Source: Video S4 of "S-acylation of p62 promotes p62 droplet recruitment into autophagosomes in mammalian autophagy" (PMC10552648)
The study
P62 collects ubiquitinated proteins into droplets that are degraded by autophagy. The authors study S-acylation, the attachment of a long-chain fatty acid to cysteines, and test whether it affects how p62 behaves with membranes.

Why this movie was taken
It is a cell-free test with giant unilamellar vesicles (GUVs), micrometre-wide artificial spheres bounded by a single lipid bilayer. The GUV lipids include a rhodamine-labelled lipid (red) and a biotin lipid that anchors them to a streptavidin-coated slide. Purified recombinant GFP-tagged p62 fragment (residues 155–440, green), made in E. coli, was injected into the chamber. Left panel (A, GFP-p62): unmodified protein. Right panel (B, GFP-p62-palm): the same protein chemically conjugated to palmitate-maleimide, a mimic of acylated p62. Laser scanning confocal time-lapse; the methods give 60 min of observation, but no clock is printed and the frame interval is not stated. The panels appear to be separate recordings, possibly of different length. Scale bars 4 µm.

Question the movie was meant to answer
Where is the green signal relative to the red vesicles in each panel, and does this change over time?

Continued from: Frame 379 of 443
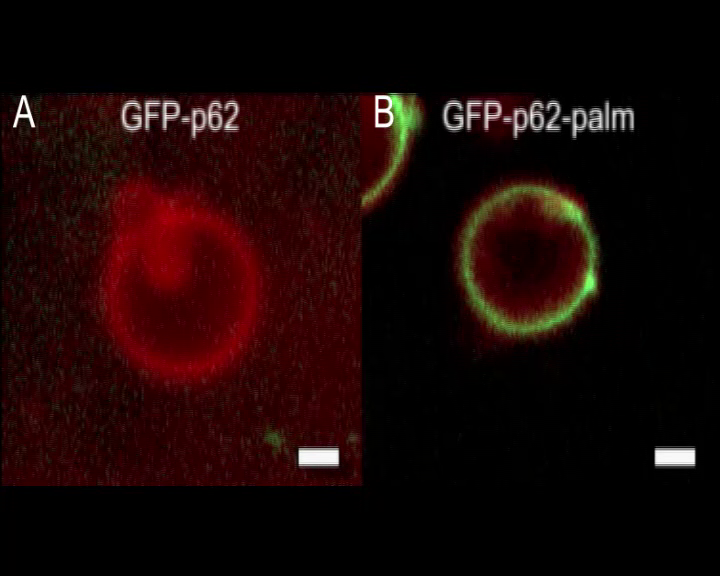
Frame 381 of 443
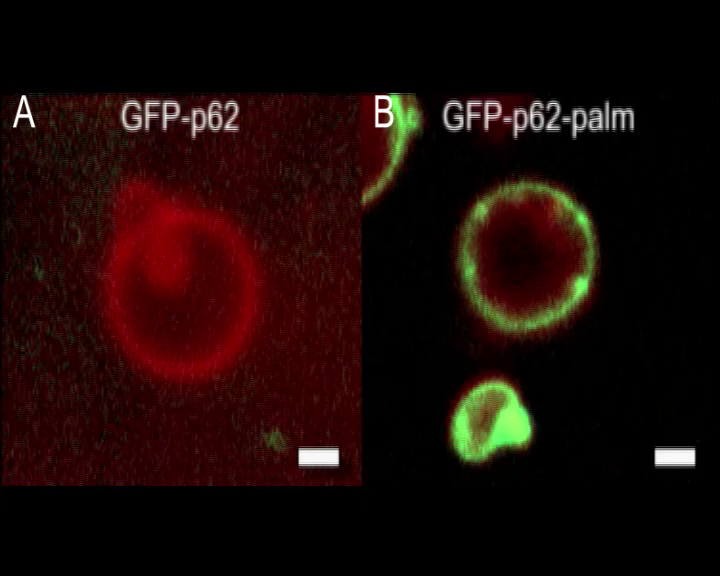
GFP-p62-palm appears on yet another membrane: a lipid body about 8 µm across drifts in below the main vesicle, already carrying more GFP than the main rim. With almost no protein visible in solution, it most likely loaded earlier or elsewhere in the chamber. It first shows GFP over most of its face with rhodamine at its edge, then a rim around a dimmer centre with a dense GFP lobe on one side. The body is probably tumbling or crossing the focal plane; the lobe could be folded, stacked bilayers or an aggregate of lipidated protein. It does not touch the main vesicle.

The main vesicle keeps its continuous coat. Its right-hand cluster blurs, then is compact again slightly lower, while patches appear at the upper left and left. The inward broadening at the upper right shrinks, so it was a transient fold, tilt or attached lipid.

Unmodified GFP-p62 still forms no coat, and the overlapping small vesicle only shifts slightly.

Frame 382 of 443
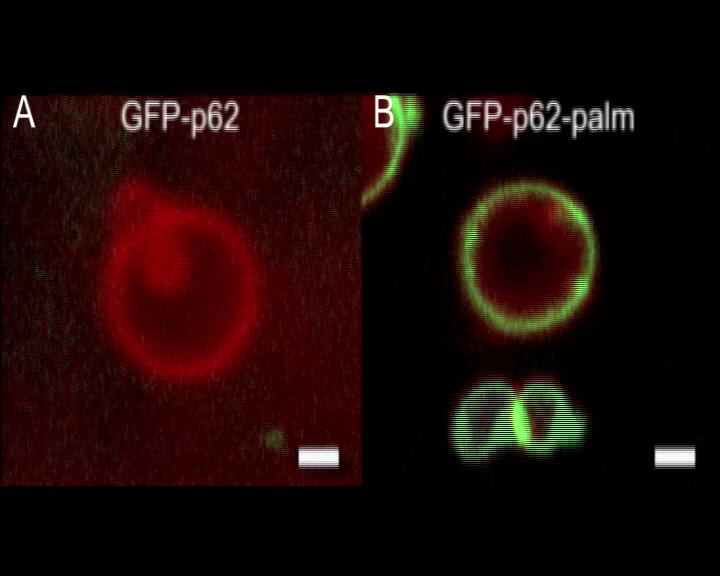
The small GFP-p62-palm-coated body is drifting past the tethered vesicle, not dividing. Its two apparent halves have nearly the same outline, each with a dimmer centre and a lobe on the same side. They are most likely one body caught at two moments in an interlaced frame, about 5 µm apart, and the bright seam between them is where the two images overlap rather than protein gathering at a contact. The lobe travels with the body and keeps its orientation, so it is probably attached folded membrane or clustered lipidated protein, and tumbling looks minor over this step. The body carries its coat through solution with almost no visible GFP, again consistent with a stable lipid anchor.

The main vesicle barely moves, as its biotin tether would predict, and keeps a continuous coat. Its left-side patches smooth out and the right-hand cluster looks weaker, though frame blending may contribute.

Unmodified GFP-p62 still leaves its rim uncoated; only a faint speck remains away from the vesicle.

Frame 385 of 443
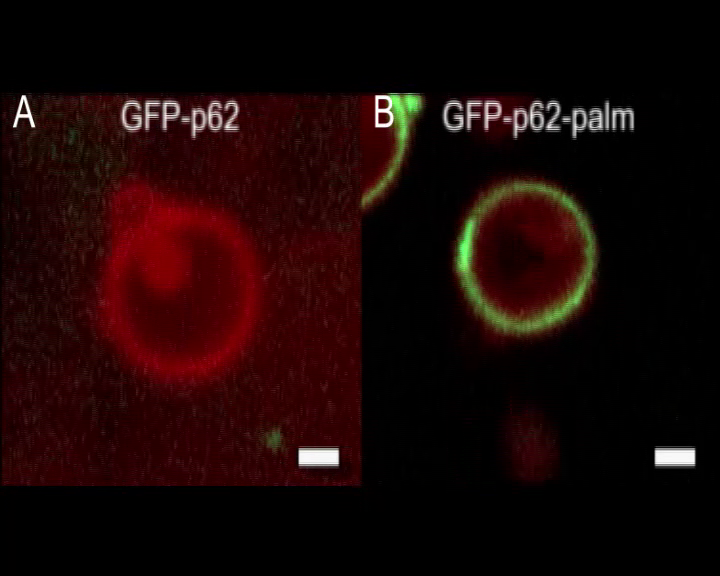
The small GFP-p62-palm-coated body leaves the focal plane, and its passage supports the one-body reading: the two apparent halves become a single vesicle with a lobe on one side, then a smaller disc with a GFP-bright edge, and finally only a faint rhodamine blur. Losing a coat this abruptly is unlikely to be palmitoyl chains releasing, since the tethered vesicle keeps its own coat over the same few frames. The body has probably drifted or sunk out of the optical section, where blurred lipid signal remains visible longer than GFP.

On the main vesicle, the right-hand cluster flattens into the layer while a patch on the upper left becomes a compact, brighter one about 3 µm farther down the left side. This is probably one cluster sliding in the fluid bilayer, though a different one could have entered focus. The haze inside the upper right is now mostly rhodamine.

Unmodified GFP-p62 still forms no coat: two specks touch the lower rim, then vanish.

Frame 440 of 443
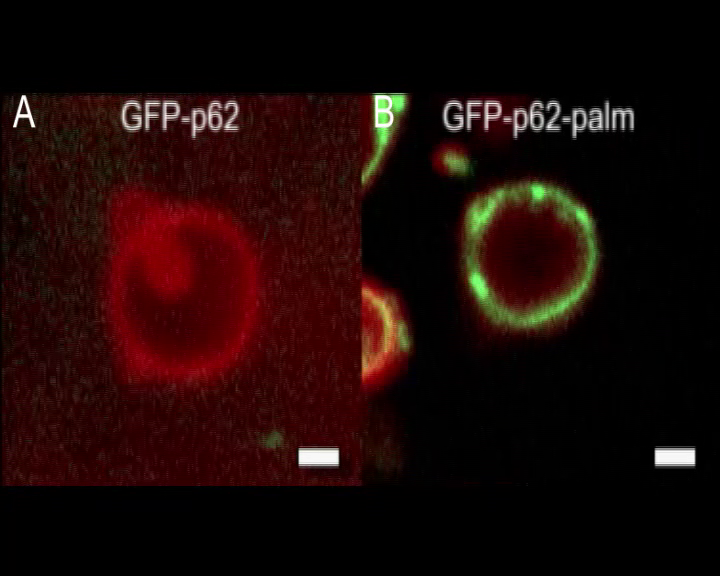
GFP-p62-palm ends this interval anchored in a continuous layer on the tethered vesicle, with almost no protein visible in solution. Its coat is now at its brightest, while the rhodamine rim is unchanged and the outline narrows a little further, to about 12.8 µm. Protein kept on a smaller membrane, late capture of protein, or a more tilted optical section of the bilayer could each contribute. Clusters gather at the top, some bulging inward, smooth out mid-interval, then reappear on the upper left, lower left and top. Mobile lipidated clusters or attached lipid probably pass around the rim or through focus.

A blurred rhodamine body below regains GFP within a few frames, as a coated body returning to focus would, and more GFP-carrying lipid bodies drift by. The large neighbour keeps its coat as its visible edge shifts. A late arrival at the left has an inner GFP-rich contour within stronger rhodamine; nested bilayers are possible, but motion between scans could also offset the signals.

Unmodified GFP-p62 still forms no coat: specks on the lower rim and at the small-vesicle junction vanish. The main vesicle turns angular at its lower left as a lipid bulge appears there, probably attached or slack membrane, without recruiting GFP. Together, the panels support the palmitoyl chain as what gives p62 lasting membrane affinity, although protein delivery was not matched.

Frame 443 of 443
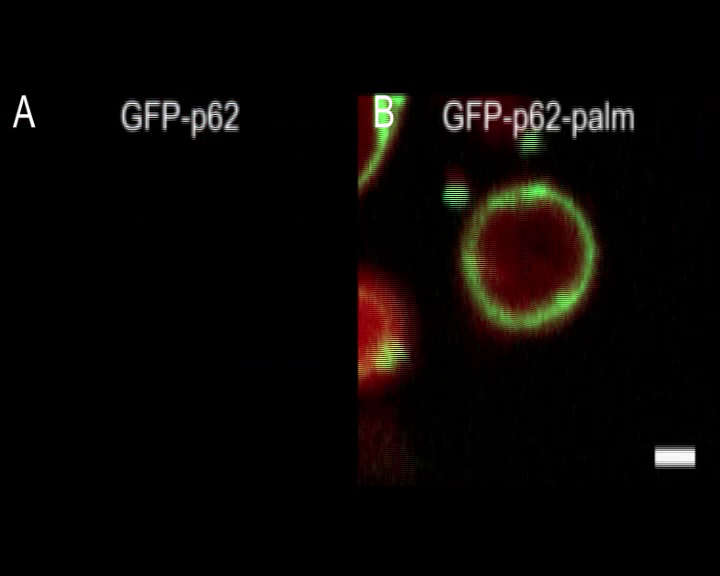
GFP-p62-palm stays anchored to the last frame: the tethered vesicle keeps a continuous coat over a GFP-free lumen, with almost no protein visible in solution. The clusters on its left side smooth into the layer, leaving slightly brighter stretches at the top and lower right, as mobile clusters spreading in a fluid bilayer or leaving focus would do.

The neighbour at the left loses its separate inner contour, so motion or focus now explains it better than nested bilayers. A compact GFP cluster appears on its edge, then blurs as rhodamine spreads across its face, probably as the focal plane nears its cap. A small GFP-carrying lipid body drifts close to the main vesicle without visible fusion; its split appearance is probably one moving body in interlaced frames.

Unmodified GFP-p62 is uncoated when last seen. Its panel then goes blank, scale bar included, so that recording has ended; the vesicle did not burst.

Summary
P62 collects ubiquitinated cargo for autophagy. Here a purified fragment meets bare lipid vesicles without LC3 or ubiquitin, so recruitment must come from protein-lipid contact. Times are frame numbers because no interval is given. At frame 1 only rhodamine membranes are detectable. Unmodified GFP-p62 fills its solution by about frame 21, peaks around frames 52–66, then fades from about frame 80, never forming a coat on its vesicle. GFP-p62-palm becomes visible in solution around frames 25–31, with convincing patches on the rim by frame 52 and a nearly continuous coat by frames 90–108. Its free protein peaks near frame 72 and is almost undetectable from about frame 185, yet the coat remains to frame 443 and even brightens. Clusters move within it, and neighbouring lipid bodies also carry GFP. The likely mechanism is insertion of palmitoyl chains into the outer leaflet, with slow release. The palm lumen excludes protein; the faint haze in the unmodified lumen disappears with the solution signal, so it was probably blur, not leakage. Membrane shape fluctuates, and the palm vesicle's outline shrinks late, but no lasting tubulation or rupture appears.

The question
Unmodified GFP-p62 stays in solution around its vesicle; GFP-bright bodies touch the membrane (frames 97–99 and 216–221) without leaving a coat. GFP-p62-palm changes from undetectable (frame 1), to solution plus patches on the rim (frame 52), to a continuous layer (frames 108–443). The movie answers the location question clearly: at equal brightness in solution, the palm rim at frame 52 is already about 1.4 times the unmodified rim, and frames 217 and 379 show the lasting difference. The paper's companion movie with a short p62 peptide shows a similar contrast, and solution signal also fades there. The cause and rate are only partly established, because delivery was unmatched, the panels may not share a brightness scale, timing is unstated and essentially one main vesicle represents each condition. Panel A's final blank (frames 442–443) is the recording ending. Palmitate-maleimide is also a mimic, so natural S-acylation in cells remains untested here.

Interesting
1. The palm coat outlasts visible free protein and brightens by roughly 45% from frame 217 to the late frames (411–440), while rhodamine on the rim hardly changes. Several modified cysteines or oligomerisation could strengthen binding, GFP-bright particles can lodge on the rim (frames 256–264), and a changed optical section could contribute. Retention is clear; the explanation is a guess. Test with buffer washout, mass spectrometry of palmitate number, and cysteine mutants.

2. Bright clusters move, merge or vanish over the smoother coat. Lipidated p62 may self-associate; p62 UBA domains form dimers (PMC6923396), but attached lipid bodies, folds or focus changes are possible. Confidence is moderate for mobility, low for self-association. Test with FRAP, three-dimensional imaging and UBA dimerisation mutants.

3. The palm vesicle dents and recovers (frames 64–161). Its visible diameter then falls from about 15.2 µm (frames 160–250) to 12.8 µm (frame 440), about 16%, with a step as the vesicle shifts about 4 µm around frames 260–266. The unmodified vesicle dips only a few per cent and largely recovers. Protein insertion, osmotic water loss or membrane shedding could contribute, but the rhodamine rim also broadens and the lumen haze rises, as expected if the focal plane leaves the equator. Confidence that the vesicle itself shrank is low. Test with z-stacks, osmotic matching and palm-free controls.

4. Unmodified p62 is not always free of lipid: the body at frames 213–224 combines bright GFP with about twice the surrounding rhodamine, unlike other aggregates. Yet a new lipid body that settles on the same vesicle (frames 301–310) gains no GFP. Trapping of lipid in an aggregate, rather than bilayer binding, is the likelier reading. Test with liposome flotation of unmodified protein after removing aggregates by centrifugation.

